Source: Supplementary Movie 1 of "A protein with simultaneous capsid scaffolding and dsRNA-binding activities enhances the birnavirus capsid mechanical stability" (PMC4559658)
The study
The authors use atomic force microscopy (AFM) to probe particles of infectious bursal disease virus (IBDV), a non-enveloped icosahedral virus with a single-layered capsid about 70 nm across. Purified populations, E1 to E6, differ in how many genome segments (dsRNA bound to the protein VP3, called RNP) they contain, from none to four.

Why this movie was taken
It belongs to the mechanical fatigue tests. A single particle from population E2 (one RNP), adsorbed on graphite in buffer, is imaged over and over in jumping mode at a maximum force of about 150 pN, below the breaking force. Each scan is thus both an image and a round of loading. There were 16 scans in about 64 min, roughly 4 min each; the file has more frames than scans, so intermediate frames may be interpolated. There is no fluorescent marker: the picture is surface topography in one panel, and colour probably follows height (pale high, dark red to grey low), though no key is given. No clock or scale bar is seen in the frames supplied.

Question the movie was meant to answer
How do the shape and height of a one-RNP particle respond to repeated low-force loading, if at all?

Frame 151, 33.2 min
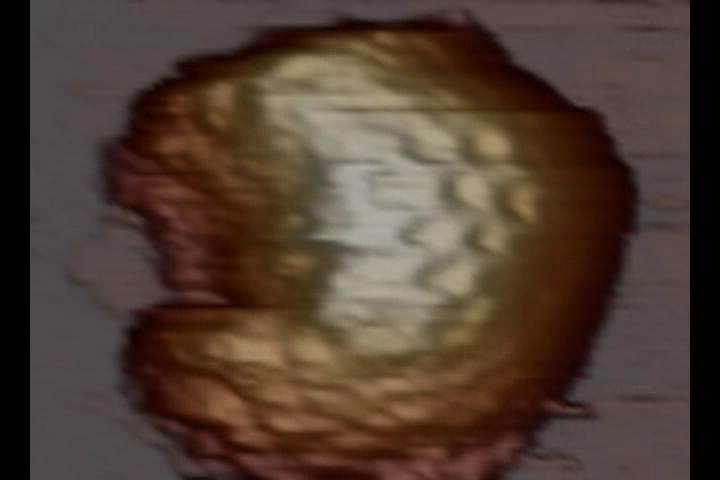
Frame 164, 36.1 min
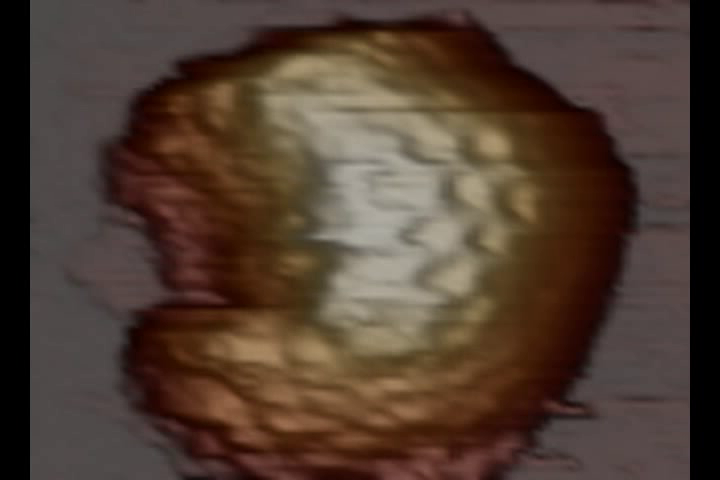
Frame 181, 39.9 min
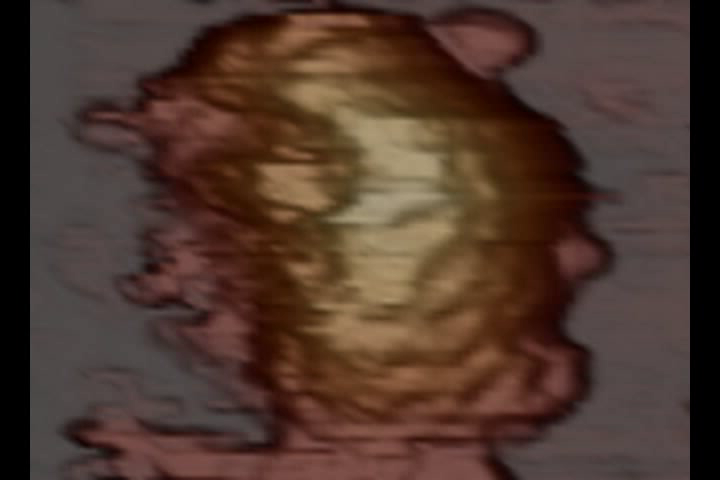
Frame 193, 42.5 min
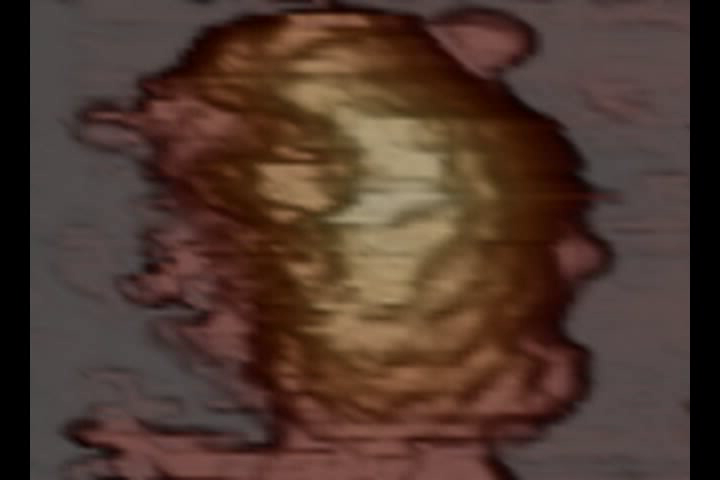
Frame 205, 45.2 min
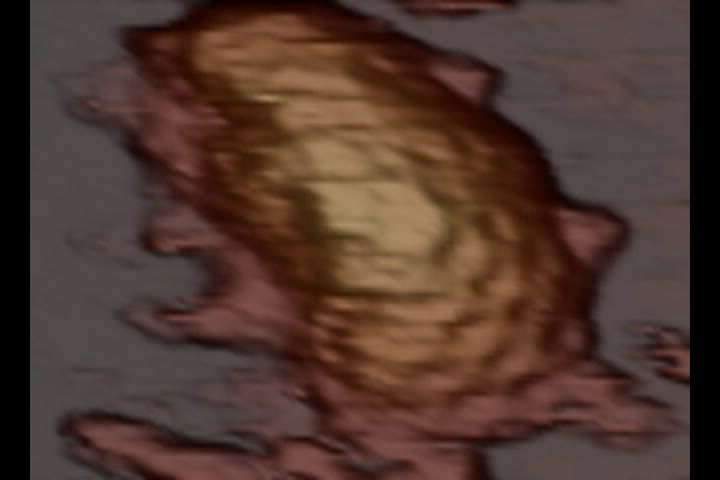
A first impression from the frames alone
Opposite-facing steps suggest that collapse events were caught partway through scans taken in alternating slow-scan directions. At 33.2 min the wall still stands on the near side of a straight border, and that lobe is gone in the next scan. At 36.5 min the high wall lies on the far side of a step, and at 39.9 min on the near side of one. The side that stands alternates over these three scans, and wall left standing is lower or missing in the following image. If the slow scan ran alternately up and down, each border would mark the moment when wall gave way under the tip. The alternation between more slanted and more upright outlines could then be drift distortion and not rotation of the wreck. This would turn single images into timed rupture events, which the notes left undecided.

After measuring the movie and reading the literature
One capsid break perhaps caught mid-scan, not three
In one image of a crumbling virus shell, a piece of wall may have broken away while the probe was partway across it, but two other steps read the same way do not hold up and nothing shows that the scans ran in alternating directions.

The deciding tests, raw slow-scan direction and line-by-line force curves, cannot be run from this file. What follows is image evidence from one particle.

The movie shows a one-RNP birnavirus capsid worn down by repeated AFM imaging. The first reader saw straight steps facing opposite ways in three successive images and proposed that each is a rupture frozen at the scan line where it happened, with scans running alternately up and down.

The movie is 21 held stills, not interpolated, so each can be compared with its neighbours. A mid-scan rupture predicts that one side of the border matches the scan before and the other side the scan after.

One of the three steps meets this. In f158 the lower-left wall ends at rows 307-308 in all 6 columns at x=150-210, though in only 8 of 15 across the wider window and 45% by luminance. Nearer the viewer it is as high as in the previous scan; beyond the border it is as low as in the next, where the lobe has gone. The signature holds at the same row whichever registration is used (median 10.5). Loss of wall within that scan is the best reading, at about 60%. A real edge torn along a scan line is the main rival: movie 2 has a straight border that looks similar in two successive images, and the tilted view sharpens such edges.

The f173 step, the only one facing the other way, is oblique and ragged, on a crown that had already sunk, and at background. The f188 line is straight, but similar lines cross the intact capsid, its colour edge sits on a video block boundary, and its score depends on registration.

So alternation has no support: 0 of 16 images show a robust far-side-standing signature, against 2 of 16 of the other sense, one of them weak. It is not excluded either. Early shear does not alternate, but the test is weak. The outlines do not flip every scan, so drift alone is an unlikely cause of the slant.

The source paper prints what appear to be f158 and f173 in Fig. 3a, and particles cut off with the far side standing in Supplementary Fig. 4, without comment in the passages read. The nearest work, adenovirus fatigue (PMC3595926), times events per image. That a raster image freezes an event at its line is general knowledge. What remains is one probable within-scan wall loss; its cause and timing are inferred.

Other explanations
1. Static tear: the tip peels wall along a scan line, the edge left is real, and the rest goes in the next scan (about 35% for f158). For: movie 2 straight border similar in two successive images. Against: the f158 lobe is unchanged up to the border and completely gone next image.
2. Tip, feedback or baseline line jumps (about 5% for the f158 lobe; about 40% for f188). For: straight lines on the intact capsid (f53). Against for f158: one-sided loss of material that stays lost.
3. Video codec and palette: hue differences peak at 16-px boundaries; affects row 112 (f188 and right flank of f158) and likely row 256 (f128). Does not explain rows 307-309.
4. Drift shear as the cause of slanted versus upright outlines (about 10%). For: some single pairs show shear of 0.05-0.09, so drift is not zero. Against: long axis 67, 65, 51, 55, 58, 62, 74, 67, 52 degrees for images 12-20, not flipping each scan; patch shear 13 to 14 is 0.055+/-0.032 against 0.34 for the whole-outline fit. Later axis values are affected by the wreck leaving the field, so this is moderate evidence only.

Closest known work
Nearest: PMC3595926 (opened, passages), adenovirus mechanical fatigue by AFM. Same: repeated low-force jumping-mode imaging, stepwise dismantling, kymographs, time-cumulative disruption maps, images scanned left to right. Differs: events are timed per image in the passages read.
PMC10081844 (opened, passages): adenovirus lacking protein V; penton loss and volume per image.
PMC13031453 (opened, passages): review; TMV rifts followed over successive images.
PMC6133545 (opened, passages): rotavirus fatigue.
PMC10760460 (not opened; title and opening): drift correction in scanning probe images.
That a raster image records an event at the line where it happened is established knowledge. Left as new: one probable example in one IBDV particle, whose image the paper appears to print.

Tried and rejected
Row-affine and patch fits for alternating drift shear: no alternation, underpowered. Straight-border detector on hue: contaminated by white clipping and codec blocks and fires on intact capsids, not used as evidence. Row profiles failed on missing values in several panels, not used. First change-point scan gave f188 8.5 and f173 near-high 5.2; varying registration reduced them to 4.1 and 3.9 with unstable rows, so both were downgraded. Edge sharpness as a tip-convolution test dropped because of the tilted rendering. Searches for printed reports of capsid rupture within one image found none, in titles and abstracts only.

